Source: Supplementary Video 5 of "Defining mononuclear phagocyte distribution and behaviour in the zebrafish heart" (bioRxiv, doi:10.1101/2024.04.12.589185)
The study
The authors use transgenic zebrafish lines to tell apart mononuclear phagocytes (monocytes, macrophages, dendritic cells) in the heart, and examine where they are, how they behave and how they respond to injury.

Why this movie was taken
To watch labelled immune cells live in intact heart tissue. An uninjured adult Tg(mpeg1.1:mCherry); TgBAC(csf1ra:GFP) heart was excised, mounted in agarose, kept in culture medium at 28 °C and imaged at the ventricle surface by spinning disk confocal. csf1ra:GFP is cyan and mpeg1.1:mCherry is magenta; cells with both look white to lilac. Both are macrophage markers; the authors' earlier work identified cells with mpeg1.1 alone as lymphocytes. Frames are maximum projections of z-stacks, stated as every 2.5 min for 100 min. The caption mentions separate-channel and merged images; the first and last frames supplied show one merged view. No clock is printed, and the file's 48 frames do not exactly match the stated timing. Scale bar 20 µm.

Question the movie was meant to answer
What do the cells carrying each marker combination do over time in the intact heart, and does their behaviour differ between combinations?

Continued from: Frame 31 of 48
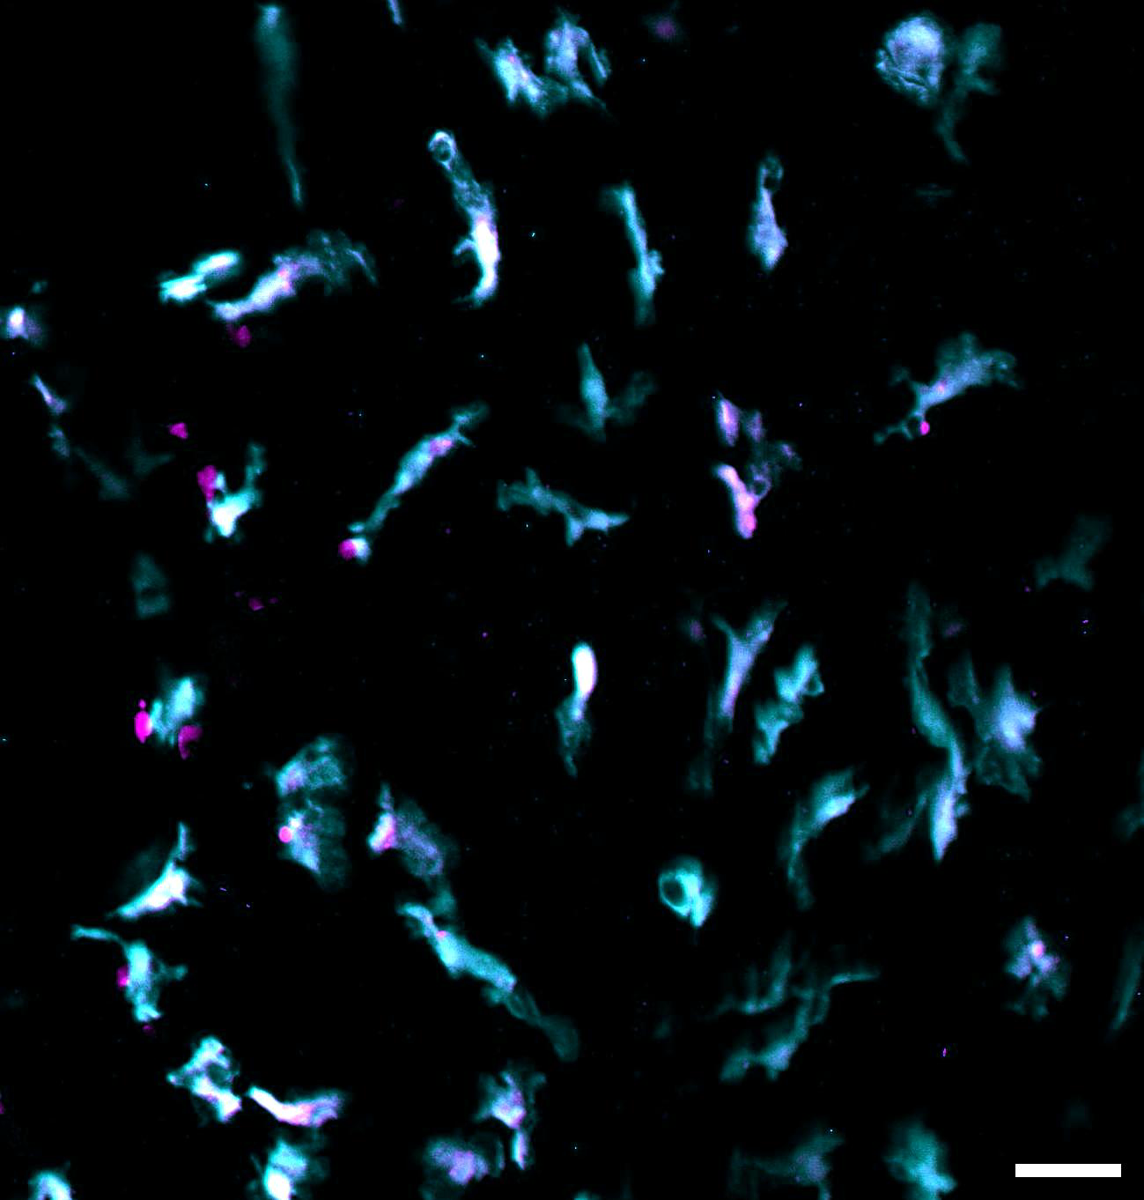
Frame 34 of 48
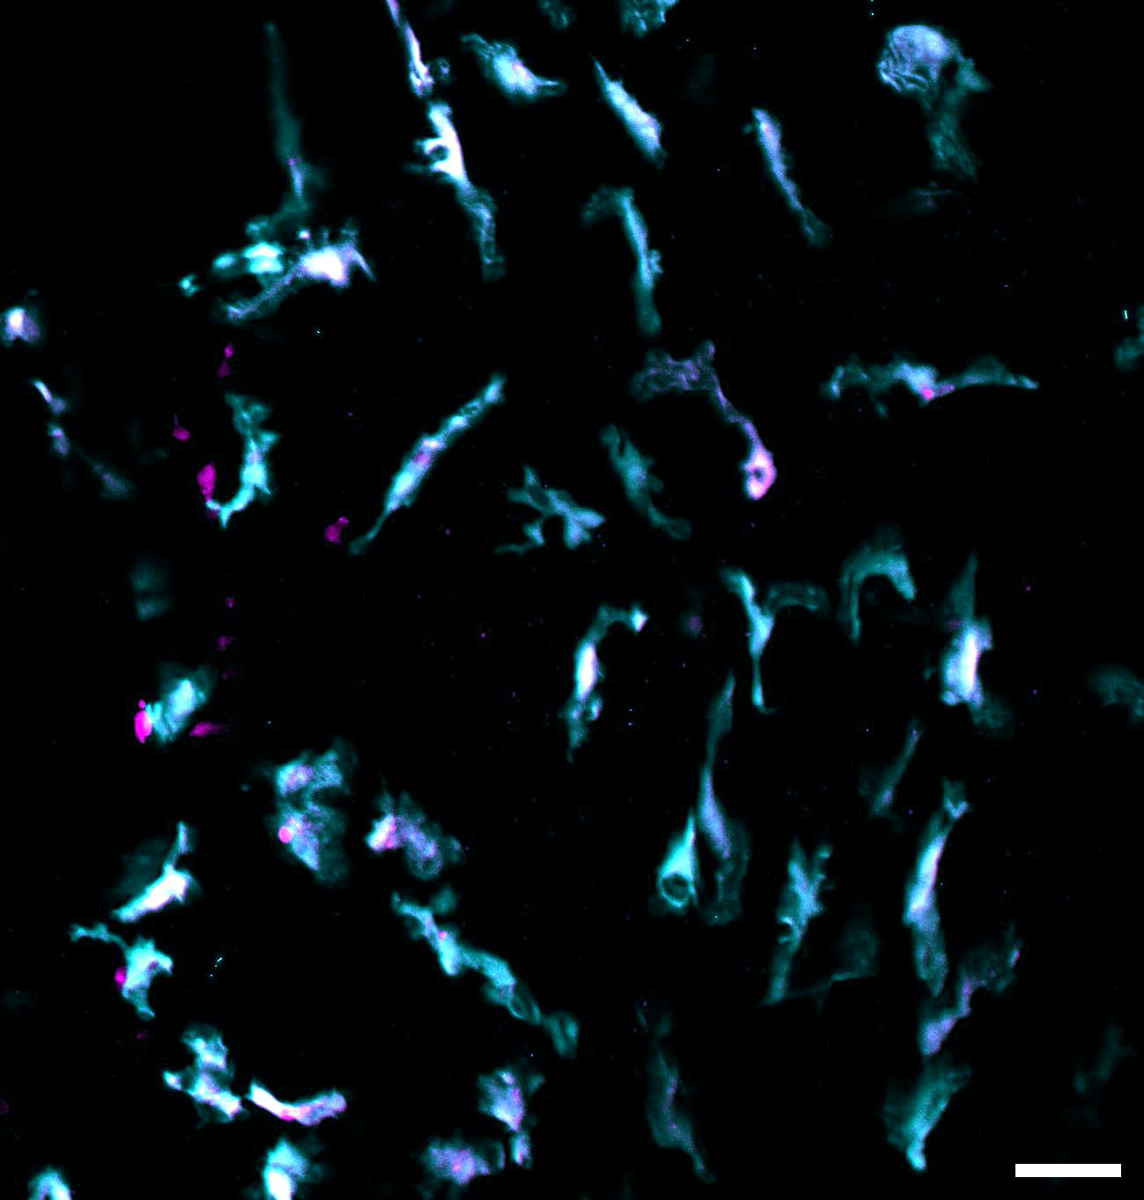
The double-positive macrophages are wrapping and sliding around what look like fixed, unlabelled structures. The bright macrophage that finished its turn moves up while its small ring stays in place: the dark spot passes from its tip into its body, then opens sideways between two prongs. The rounded macrophage's larger ring opens to a crescent and closes again at the same site as the cell grows a tapered arm. Stationary holes favour an obstacle or wrapped target over the macropinosome I suggested; uptake isn't shown.

The central macrophage advances about 28 µm past the rounded cell, after a strand briefly linked it to the cell behind. The mCherry-rich cell apparently stretches a thin neck to a distant fan.

The returning macrophage presses its tip against the isolated mpeg1.1-only cell, which shifts about 4–5 µm, then thins away. Another mpeg1.1-only cell moves about 5 µm without obvious contact, so "anchored" was too strong.

The trailing mCherry spot is drawn back to its host's body, so attachment and internalisation both remain possible.

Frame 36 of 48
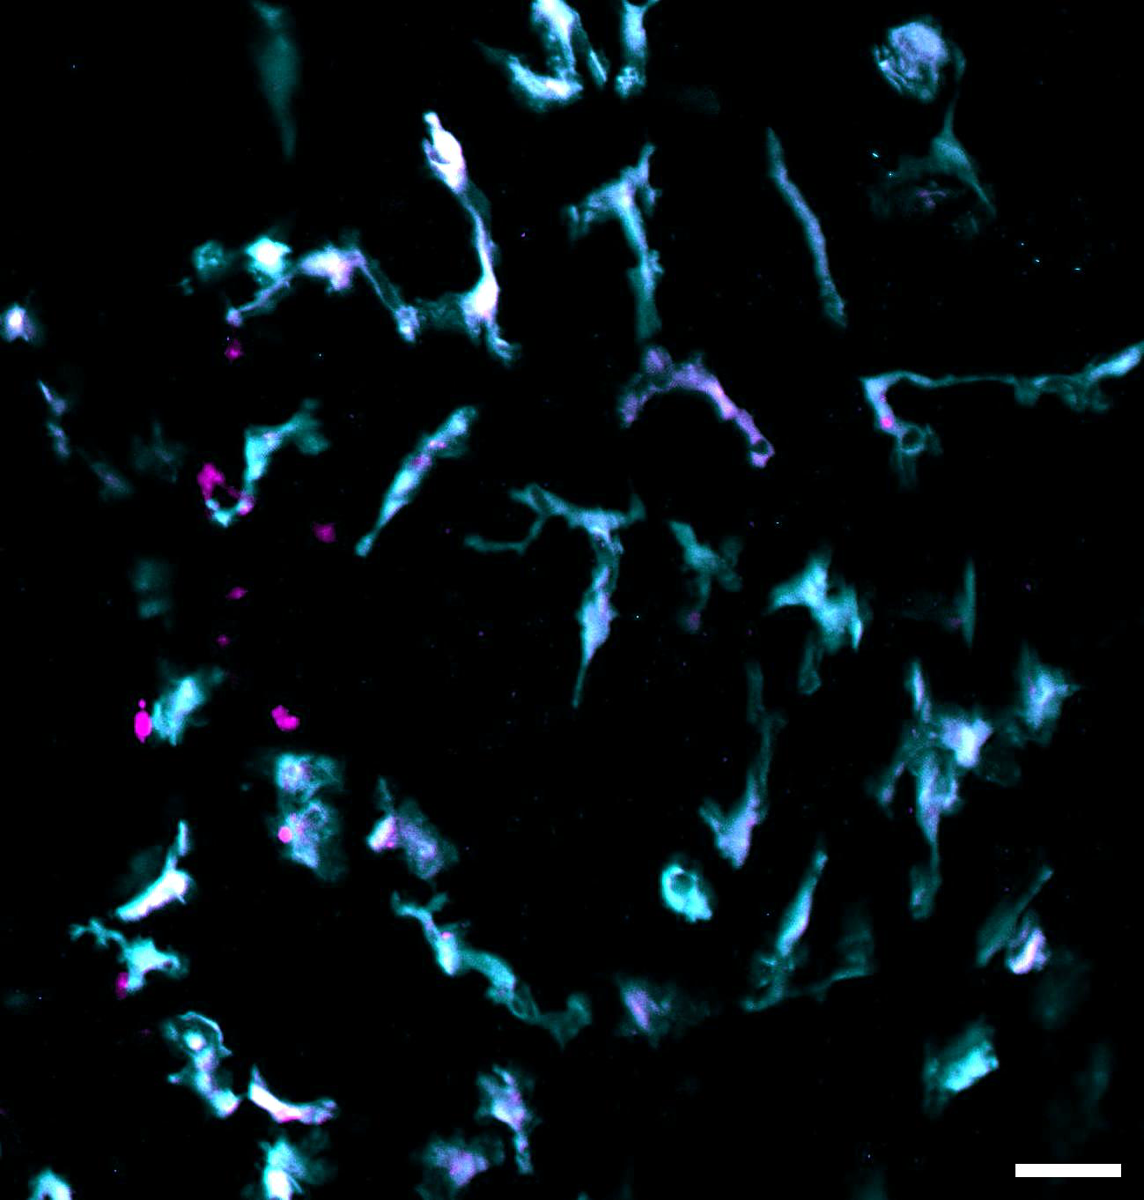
The mpeg1.1-only cells now show that they can travel. The small cell beside a compact macrophage disappears while a similar one appears about 15 µm away, then rounds up. If it's the same cell, it moved near 6 µm/min in a brief burst, so calling these cells "almost stationary" undersold them; stop-and-go movement would suit lymphocytes, though a cell arriving from another depth is possible. Another small cell moves toward its neighbour beside the hooked macrophage.

The double-positive macrophages converge without apparently fusing. Three or more gather as one descends about 14 µm and another contracts upward. Elsewhere, two bright cells meet through a newly extended arm.

The rounded macrophage withdraws its tapered arm while its hole persists, favouring a fixed obstacle or held target. The mCherry-rich cell's body spreads through its thin neck toward the fan, supporting my one-cell reading, but its tail ring shifts about 5 µm, so not every ring is fixed. The mCherry spot still follows its host's body as it swings into an L, so it is firmly attached or internal.

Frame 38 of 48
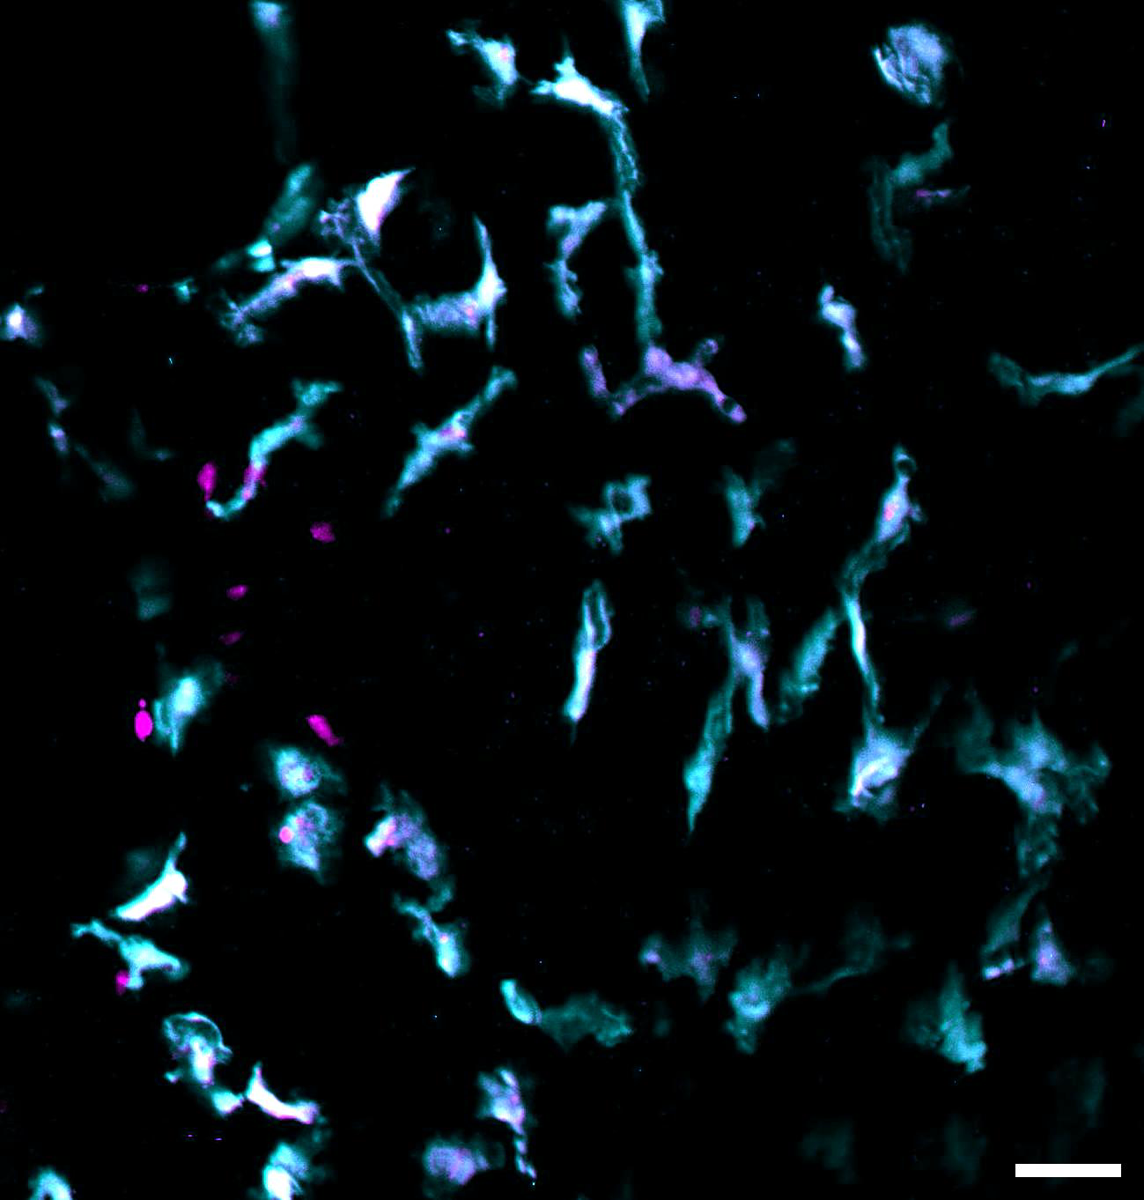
The double-positive macrophages let go of both neighbours and wrapped structures. The rounded macrophage first sends an arm forward while keeping its hole, then streams along that arm, its body moving about 18 µm within one frame (near 7 µm/min at the stated interval) and leaving no ring behind. Retaining an engulfed body now seems less likely than releasing an obstacle or resolving a large fluid-filled vacuole.

Nearby, the converged group spreads sideways and disperses, again favouring contact over fusion. The L-shaped "cell" in my last note was probably two touching macrophages: its long arm parts, and the piece carrying the mCherry spot moves about 17 µm with the spot still in its body, favouring an internal position. The mCherry-rich macrophage briefly sends a branch to apparent contact with a cell behind it, then withdraws it and spreads other arms.

Three mpeg1.1-only cells also move. One elongates and shifts about 6 µm, another moves about 8 µm before only a faint, similar spot remains farther away, and a third works its way round the hooked macrophage in steps of 7–8 µm, probably the cell that had moved toward its neighbour there. Most others stay put, supporting intermittent motility.

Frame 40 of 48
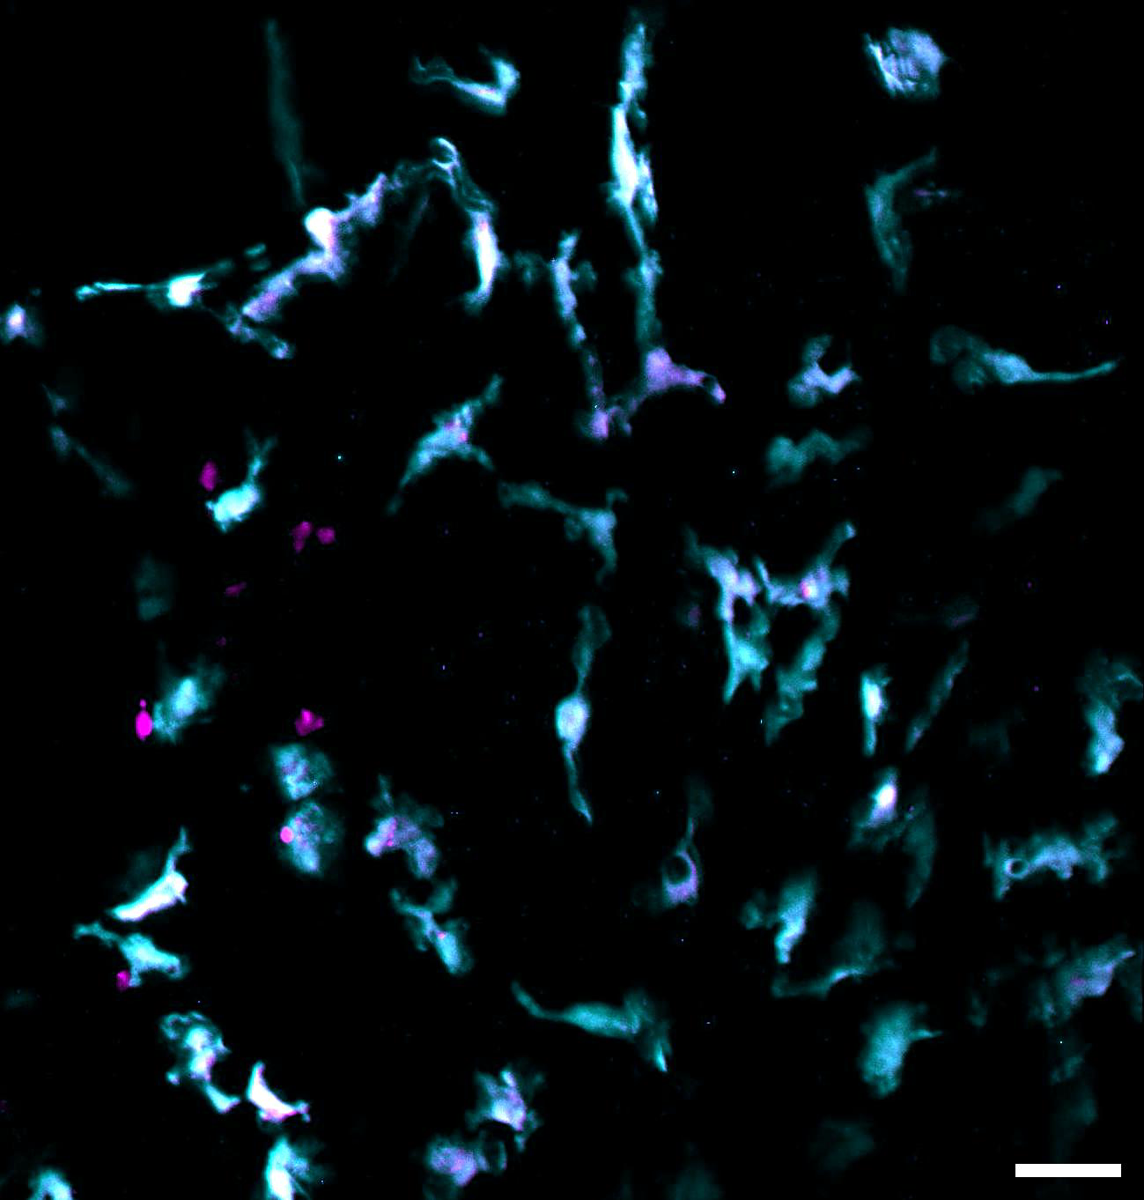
The mpeg1.1-only cells give their clearest evidence of travel so far. The one beside the hooked macrophage leaves its side as a neighbouring mpeg1.1-only cell, about 12 µm away, becomes an elongated mass, then resolves into two. Arrival of the missing cell explains this better than division, though a depth change remains possible. The macrophage meanwhile contracts to a compact body, so either partner may have ended the contact.

The double-positive macrophages keep making and breaking chains. One chain separates into three cells; the uppermost carries its mCherry spot about 22 µm toward a neighbouring group, further favouring an internal spot. The mCherry-rich cell extends an arm roughly 25 µm, then pulls most of it back within a frame. Another macrophage shortens to about 20 µm, then stretches to about 40 µm.

A second macrophage, with more mCherry, now rims a hole within about 2–3 µm of the place the rounded macrophage has just left. Two cells forming a ring in turn at one place is hard to explain by a private vacuole; both probably wrapped the same unlabelled object. A frame later the hole has shifted about 4 µm within its thin-rimmed host, so the object may move, or the cell may have closed a space of its own. Most compact double-positive cells still hold position.

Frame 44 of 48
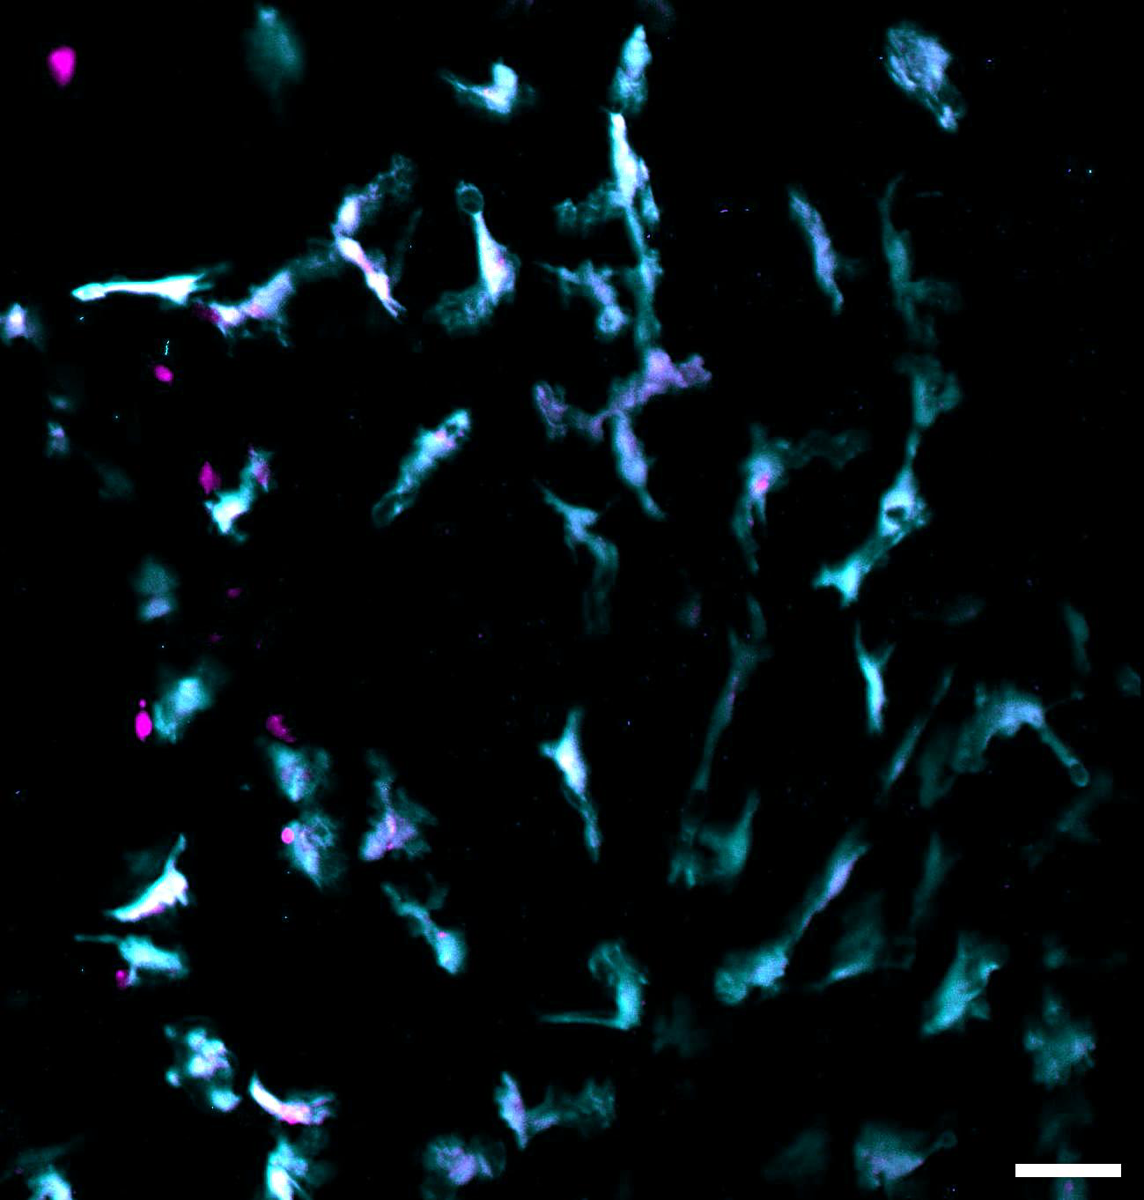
The mpeg1.1-only cells are now migrating one after another past the hooked macrophage. One of the resolved pair reaches its side, then probably passes the stationary mpeg1.1-only cell and continues beyond, covering about 20 and then 14 µm in successive frames (5–8 µm/min at the stated interval). Its partner elongates, then probably reaches the macrophage's arm. Another bright mpeg1.1-only cell enters across the field edge. These bursts suit amoeboid lymphocytes; other mpeg1.1-only cells remain parked, so motility varies within this marker group.

The double-positive macrophage group compacts, then disperses. One member carries its mCherry spot about 22 µm, again favouring an internal position, while another apparently reaches the mCherry-rich cell.

The thin-rimmed macrophage stretches away, and its hole goes with it: the ring dims to a faint outline but stays at the trailing tip, about 11 µm from where it was. A fixed obstacle cannot do that, so the cell drags a vacuole, a looped tail or an object it has picked up. Near the top, another ring behaves alike: after holding one place for several frames, it moves about 9 µm with its host's retracting tip.

